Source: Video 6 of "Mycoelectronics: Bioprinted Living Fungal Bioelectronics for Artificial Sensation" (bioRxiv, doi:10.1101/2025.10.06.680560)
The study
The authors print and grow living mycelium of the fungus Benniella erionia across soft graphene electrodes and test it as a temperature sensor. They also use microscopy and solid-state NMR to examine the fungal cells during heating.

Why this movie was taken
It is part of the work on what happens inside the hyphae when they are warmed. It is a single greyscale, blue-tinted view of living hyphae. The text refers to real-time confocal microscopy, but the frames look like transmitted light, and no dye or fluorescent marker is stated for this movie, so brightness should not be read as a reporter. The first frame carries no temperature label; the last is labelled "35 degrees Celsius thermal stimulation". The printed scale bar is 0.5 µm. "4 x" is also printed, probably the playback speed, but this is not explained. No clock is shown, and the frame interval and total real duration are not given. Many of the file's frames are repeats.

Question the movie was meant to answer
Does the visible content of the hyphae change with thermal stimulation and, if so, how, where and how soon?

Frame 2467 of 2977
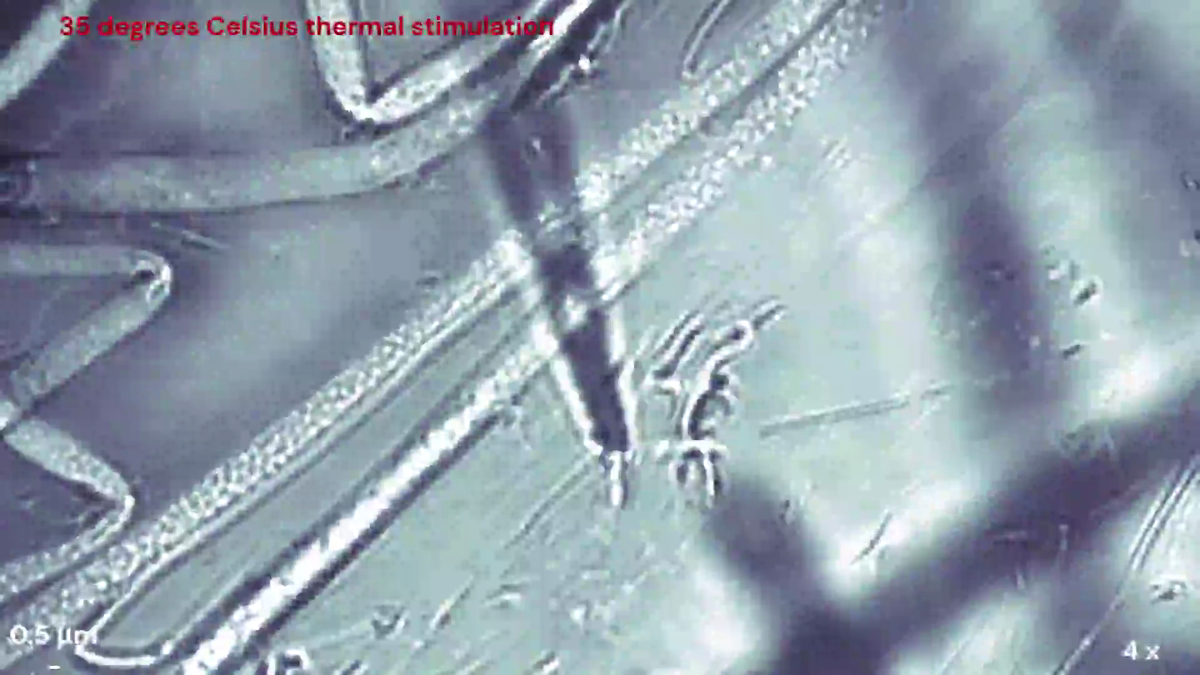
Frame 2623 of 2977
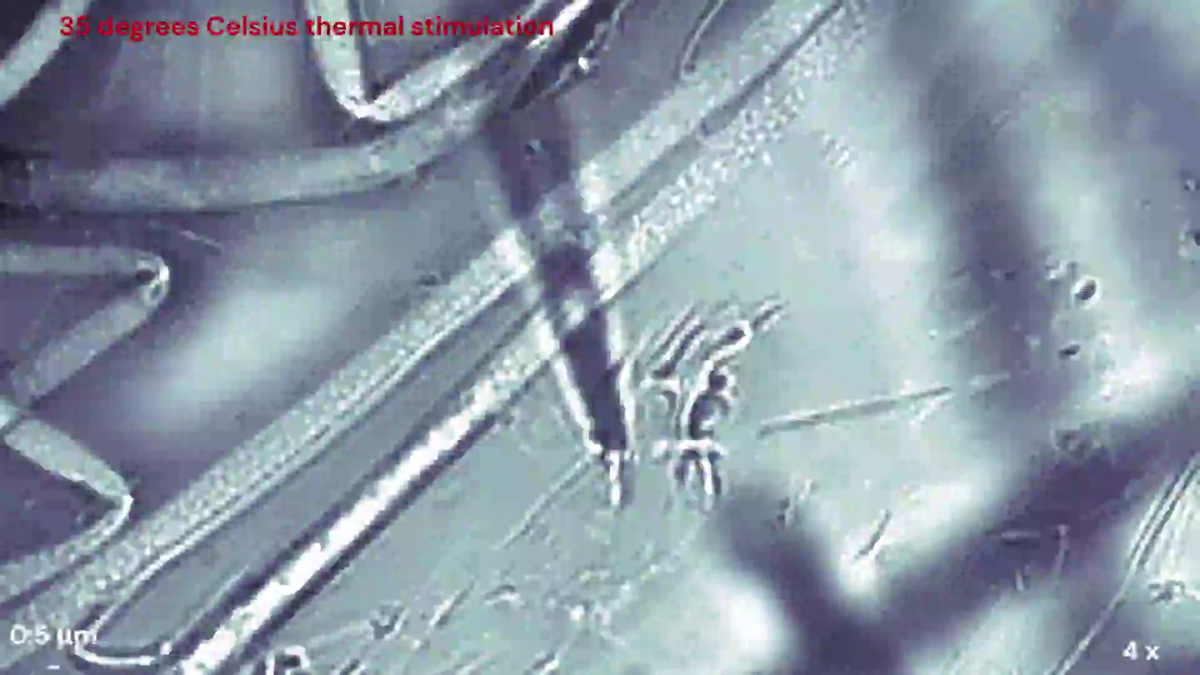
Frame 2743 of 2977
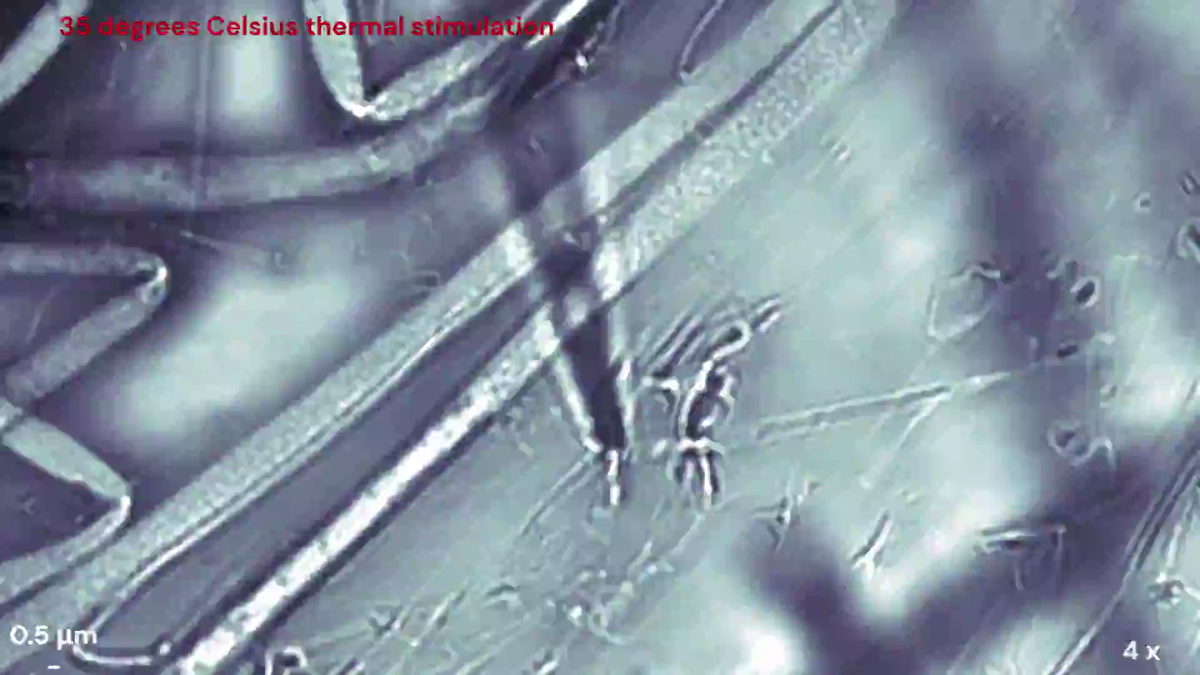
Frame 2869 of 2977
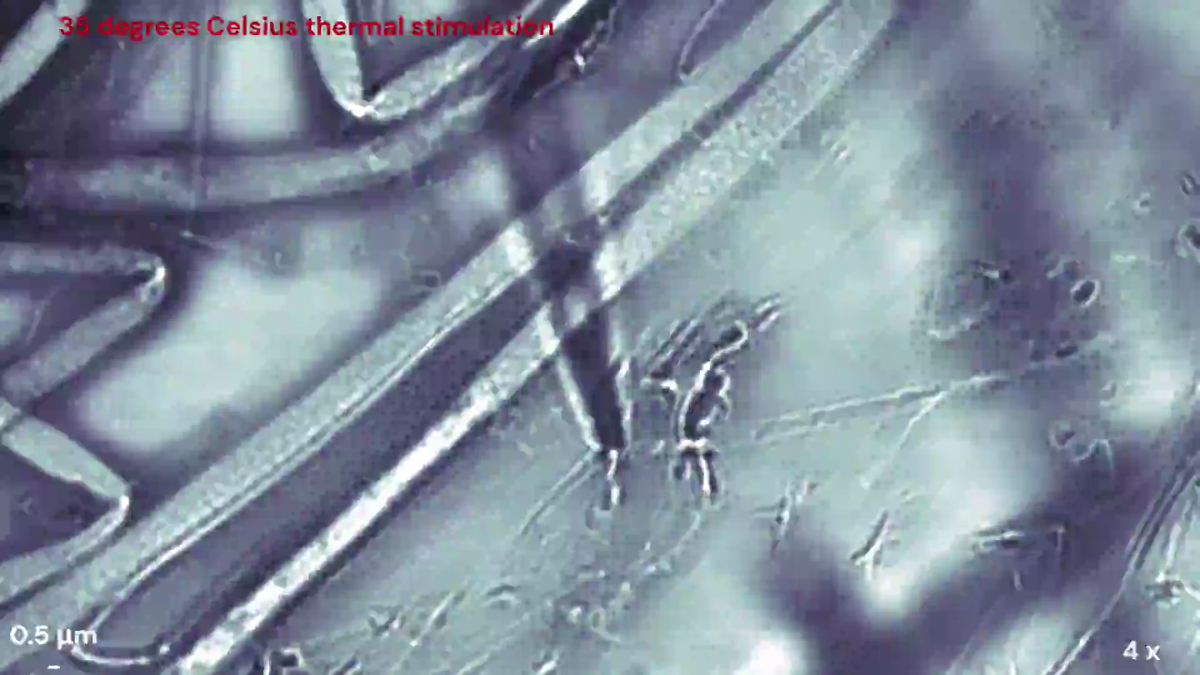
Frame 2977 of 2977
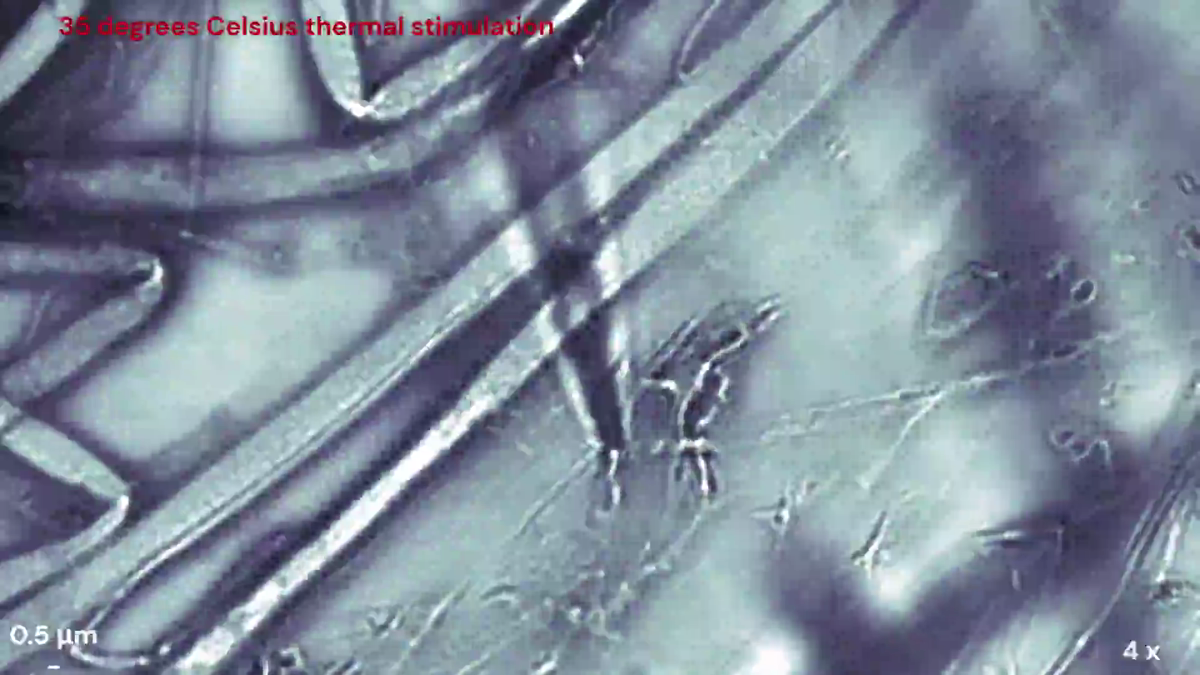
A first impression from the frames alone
Gaps between hyphae brighten in sequence, with dark margins left along the walls. Seen: a diffuse bright patch appears in the wide gap beside the hairpin bend and gains a firm edge. A second gap follows, then elongated patches appear and merge in the narrow gap between the parallel hyphae. The medium around the hyphae darkens beforehand, clearly by about frame 2324. Inference: a liquid film thins and retreats into menisci held along hyphae, clearing wide spaces before narrow ones. Hyphae holding capillary water during warming would matter to their electrical contact as well as to their physiology. A uniform focus drift would not readily give staggered patches with distinct edges.

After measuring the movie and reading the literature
Gaps between warmed fungal threads darken, then brighten
In one film of warmed fungal threads, three of three followed gaps between threads darkened and then brightened, the two wide ones from the middle outwards, probably because surrounding liquid or wet gel was drying, although neither drying nor the effect of heat was tested.

What could not be tested comes first. These files contain no film-thickness measurement, humidity, refocusing, rewetting, unheated run or imaged dead network, and none of the four other movies opened can repeat the observation. My focus control was mixed: debris was not blurred as the patches appeared, but its sharpness did change, nearly doubling in one region.

The visible event is real. In 3 of 3 gaps followed, the space between hyphae darkened and later brightened. Beside the hairpin, brightness fell from 192 to 143 near frame 2376 and rose to 204, while a patch grew from nothing at frame 2541 to 28,117 pixels. The gap beyond the curved hypha followed. In the narrow gap between parallel hyphae, two patches appeared near frames 2911 and 2941 and joined by the end. Median onsets were 2671, 2746, then 2936 and 2951; the last gap was still brightening when the movie stopped.

In the two wide gaps, points far from hyphae opened first (rank correlation -0.81 and -0.65). In the narrow gap this was weak, and several smaller patches elsewhere showed the reverse. So opening from the centre holds for 2 of 3 gaps, and wide-before-narrow is an order among three places, confounded with position.

The best reading is that liquid or wet gel between hyphae dried. A curved surface bends transmitted light away and looks dark; once the middle flattens or dries, it looks bright, with wedges left along the walls. I put this at about 70%. A free film and a sinking gel surface cannot be separated. Focus change (12%) and an air pocket under a coverslip (8%) remain possible. That warming caused the drying is untested.

The source paper prints the end state in Fig. S13B without remarking on the gaps; it reads the movie as vacuole fusion or lipid-droplet enlargement. I found no drying discussed for it. Texture inside hyphae fell in three of four boxes before the patches opened, while the surroundings were already darkening. Drying is therefore a confound for reading vacuoles from this movie. It does not refute the separate electron microscopy, and nothing here tests the sensor.

The nearest opened paper shows a receding liquid front pinned by bacteria (PMC6824842); films held by hyphae are also known. What remains is a small new instance and a caution. A focus stack, a rewetting run and an unheated run would settle it.

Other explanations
1. Focus change alone, about 12%. For: debris sharpness shifts in two of three regions, and in one nearly doubles from 2301 to 2866. Against: debris is not blurred as patches appear, gaps are staggered, new bright centres have no counterpart in a blurred early frame (r at most 0.19). Gaussian blur is a poor substitute for a real focus stack. A thinner film could also sharpen debris.
2. Gel surface drying and sinking rather than a free film, about 35%, counted inside the 70%. Not separable here.
3. Air pocket growing under a coverslip, about 8%. Against: isolated starts at gap centres with graded edges. For: mounting is not described.
4. Shadow or refraction from out-of-focus objects, about 4%. For: such structures explain some right-hand changes plausibly. Against: left patches follow in-focus hyphae.
5. Fluid uptake or release by hyphae, about 3%. No direct evidence.
6. Compression, splice or display change, about 3%. Steps occur at keyframes but the trend continues between them and differs between gaps.

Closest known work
Nearest, PMC6824842 (passages opened): a thin receding liquid front clears a surface and leaves microdroplets pinned around bacterial cells. Same: retreating liquid retained by microbes, seen live. Differs: bacteria and droplets, not gaps between hyphae; liquid is established there, inferred here.
PMC9239063 (passages opened): liquid film to about 10 µm around hyphae on agar. Differs: no drainage sequence.
PMC8292388 (passages opened): hyphae draw water films and raise pore wetting. Differs: soil chips over days.
PMC13637486 (passages opened): liquid patches and films along Pythium hyphae in air-filled channels. Differs: transport, not drying gaps.
PMC10069029 (passages opened): electrical behaviour of drying mycelium composite blocks. Differs: bulk, days, no microscopy.
PMC5467244 and PMC5786051: search results only, not opened.
Left as new: only the filmed order of opening in three gaps beside warmed hyphae, if it is drying.

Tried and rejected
- Constant focus as a claim: withdrawn; debris sharpness varies.
- Width rule as a general law: withdrawn. Three gaps only; final patch size cannot be used as an independent width because early patches have longer to grow.
- Global gain as sole cause: gaps A and B brighten while C darkens.
- Keyframe artefact as sole cause: steps are seen, the trend is not limited to them.
- Phase correlation of hyphal regions after about frame 2000 failed as appearance changed.
- Fixed threshold 178 misses gap C, which can be seen; half-rise and direct viewing used instead.
- Earlier C distance result (-0.20) was contaminated by hyphal-edge pixels; the cleaned patches remain weak.
- Texture inside hyphae: three of four boxes fall between frames 1081 and 1921 (24.8 to 12.7, 16.1 to 11.5, 17.3 to 9.8), the fourth does not (8.6 to 8.3); drift was followed only approximately.

